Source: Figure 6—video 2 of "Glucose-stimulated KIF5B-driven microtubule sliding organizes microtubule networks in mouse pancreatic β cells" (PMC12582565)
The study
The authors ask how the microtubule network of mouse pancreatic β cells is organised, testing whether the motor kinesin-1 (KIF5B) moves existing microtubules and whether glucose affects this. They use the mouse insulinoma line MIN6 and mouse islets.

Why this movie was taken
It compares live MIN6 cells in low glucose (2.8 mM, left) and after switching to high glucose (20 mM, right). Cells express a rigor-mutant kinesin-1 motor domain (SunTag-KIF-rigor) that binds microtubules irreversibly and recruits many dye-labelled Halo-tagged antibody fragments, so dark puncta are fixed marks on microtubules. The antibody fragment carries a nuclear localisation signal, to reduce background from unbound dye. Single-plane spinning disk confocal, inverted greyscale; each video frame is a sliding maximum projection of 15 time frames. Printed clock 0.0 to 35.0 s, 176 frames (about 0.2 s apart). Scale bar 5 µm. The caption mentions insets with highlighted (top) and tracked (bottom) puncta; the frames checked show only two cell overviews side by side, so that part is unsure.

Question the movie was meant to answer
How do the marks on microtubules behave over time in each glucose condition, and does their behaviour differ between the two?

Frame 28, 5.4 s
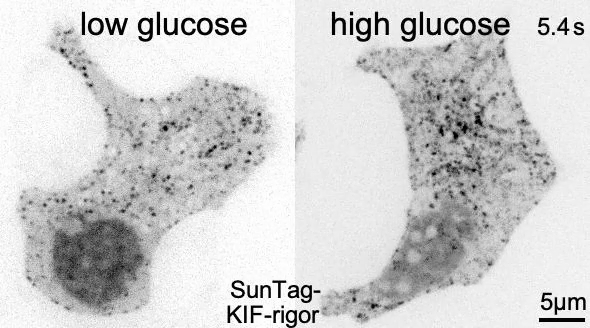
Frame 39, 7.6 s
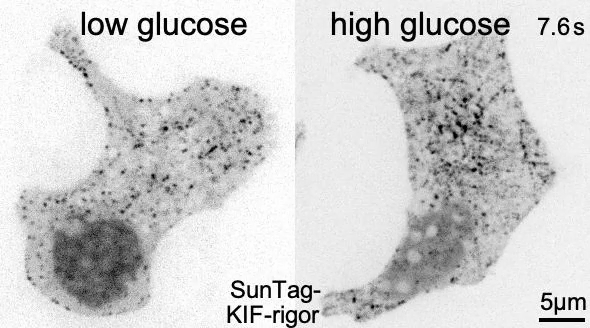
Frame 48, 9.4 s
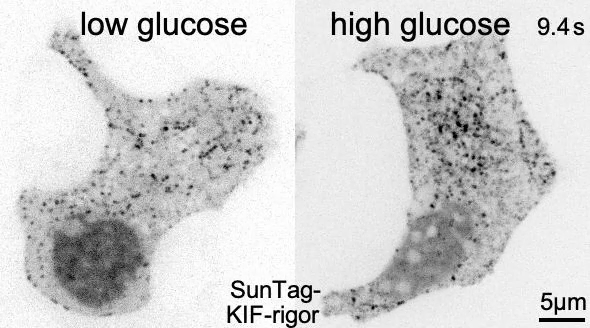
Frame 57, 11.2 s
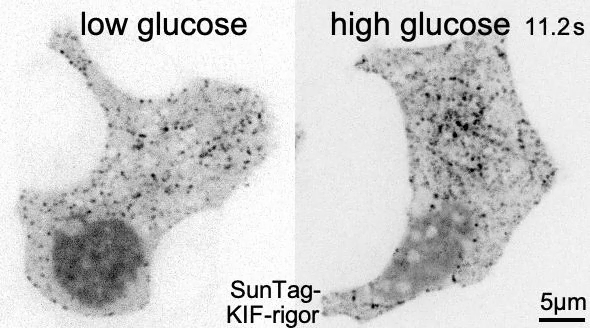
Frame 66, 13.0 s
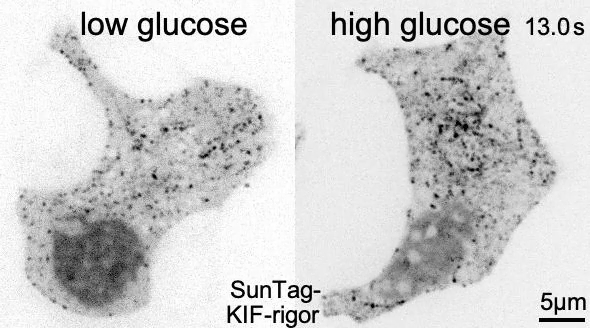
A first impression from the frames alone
A compact streak opens into a beaded line in low glucose, as if filaments spread along one axis. Separate marks merge into a short dense oblique streak (about 4-7 s), which becomes a longer beaded line by 9.4 s; a second row aligns between it and the lobe tip by about 13 s. Both rows then largely hold. Fixed marks on one filament cannot compact and then spread, so the event needs relative sliding in a small bundle, a tilted filament flattening into the plane, or new marks entering focus. It is the most organised event in the condition expected to be quiet, and it leaves a lasting alignment. Low glucose may allow rare sliding that ends in bundling.

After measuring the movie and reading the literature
Microtubule marks shuttle briefly; no lasting spread
At one site in one resting insulin-secreting cell, neighbouring microtubule marks drew together by about a fifth of a micrometre and parted again, which made them blur into one streak; the bead row did not lengthen, and similar small events occur in the other cells, including those depleted of kinesin-1.

The first reader saw marks in a resting β-cell line merge into a streak and then open into a beaded line that stayed. Two tests limit what can be said: there is no z-stack, so tilt is untested, and a test of whether two marks move as a rigid unit against a third did not separate them.

The streak is real, in 1 event at 1 site in 1 low-glucose cell. It did not open into a longer line. The marks at the two ends of the row were in place by frame 8, and their separation was 1.86 µm then, 2.05 during the streak and 1.72 at frame 83.

The change was in the middle. Two marks moved 0.25-0.3 µm towards the lobe tip up to frame 41 and returned by about frame 53-56; the mark ahead moved about 0.1 µm the same way. The gap between the leading pair fell from about 0.65 to 0.46 µm and recovered. Marks this close can hardly be separated, and each video frame is a maximum over about 1.5 s. A simulated shift of this size makes such a streak. Some beads near frame 60 simply appear in place.

Against a simple sliding account, both gaps vary equally, the two leading marks dim by 17-19% during the approach, the rear end mark moves the opposite way, and one mark is lost for five frames. I therefore put axial shuttling with some relative sliding at 45% and tilt or bending at 35%. Shared filaments and the motor are inferred or untested.

A lasting bundle is not supported. Streaks return at this site, though mark identity is then unclear. The second row does strengthen and hold, but it was chosen after seeing it and several of its marks were there at the start.

The event is not special to low glucose. Gaps that dip and recover occur in 11 of 58 neighbour pairs in that cell (7 of 48 without this site), 9 of 35 in high glucose, 3 of 6 in the scrambled control, and 9 of 36 and 4 of 6 in the two KIF5B-depleted cells. These are single cells, two with few pairs, so no difference between conditions is claimed. The site is busier than the rest of its cell, and its streak is the longest listed.

The paper already plots that about a quarter of marks in low glucose move over 0.3 µm in 5 s, and that such moves persist after depletion; its inset from this cell lies elsewhere. The nearest opened paper reports marked segments moving reversibly towards transient pinning points. What is left is one more instance. Raw frames with a thin z-stack would separate sliding from tilt.

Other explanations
Tilt, bending or buckling of one filament: about 35%. For: A-B gap returns to its earlier value; A dims 19% and B 17% during the approach; A, B and C move in the same sense; single focal plane. Against: needs about 45 degrees of tilt between A and B; C brightens rather than dims (though C's identity is unsure). A z-stack would decide.
Beads entering focus or binding in place, or mistaken identity between marks: about 15% as main cause. For: beads near frames 58-60 appear in place, band signal rises, C is lost for five frames. Against: A and B are tracked throughout frames 20-62.
Sliding that ends in a lasting bundle (first reader): under 5%. Against: ends pre-existed, no net lengthening, streak runs recur. For: the second row's signal does rise and hold.
KIF5B as the driver: not tested. Similar events are seen in 2 of 2 KIF5B-shRNA cells, but depletion is partial and n is one cell each.

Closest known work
PMC4790857 (opened, passages; nearest): bleached marks on microtubules of LLC-PK1 cells show segments moving towards a transient stationary pinning point, then relaxing; dynein implicated. Same: reversible approach of marks. Differs: epithelial cells, visible bends, no glucose. Left as new: only one more instance, in a MIN6 cell at low glucose.
PMC12582565 (opened): same cell; net displacement per mark plotted, not reversals or gaps.
PMC5364406 (opened, passages): lateral microtubule fluctuations in COS-7 cells.
PMC4739764 (opened; keywords found no mark data): kinesin-1 microtubule sliding in fly neurons, from its abstract.
PMC13015778 (abstract only): review of moving microtubules.
Older work on back-and-forth microtubule motion was recalled but not found by search.

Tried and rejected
Temporal erosion to undo the sliding maximum gave no cleaner tracks. The first peak search failed (filter error), redone in a check. First population counts included printed text (high-glucose values of), redone in checks. Band signal rises from 2906 to about 5100 before the streak peak, so some marks brighten or enter; saturation blocks a conservation test. Rigid A-C unit against fixed B: tested in a check, not established. Measurements against "ordinary": the target streak lasts 35 frames and reaches 2.78 µm, the longest listed in any of the five cells, though one sh1 event lasts 39 frames; gap changes of >=0.2 µm in 3.6 s are 11% of pairs in the low-glucose cell but 8% without the site. My tracker does not reproduce the paper's moving fractions (7-9% against about 25% in low glucose), so rates are rough.

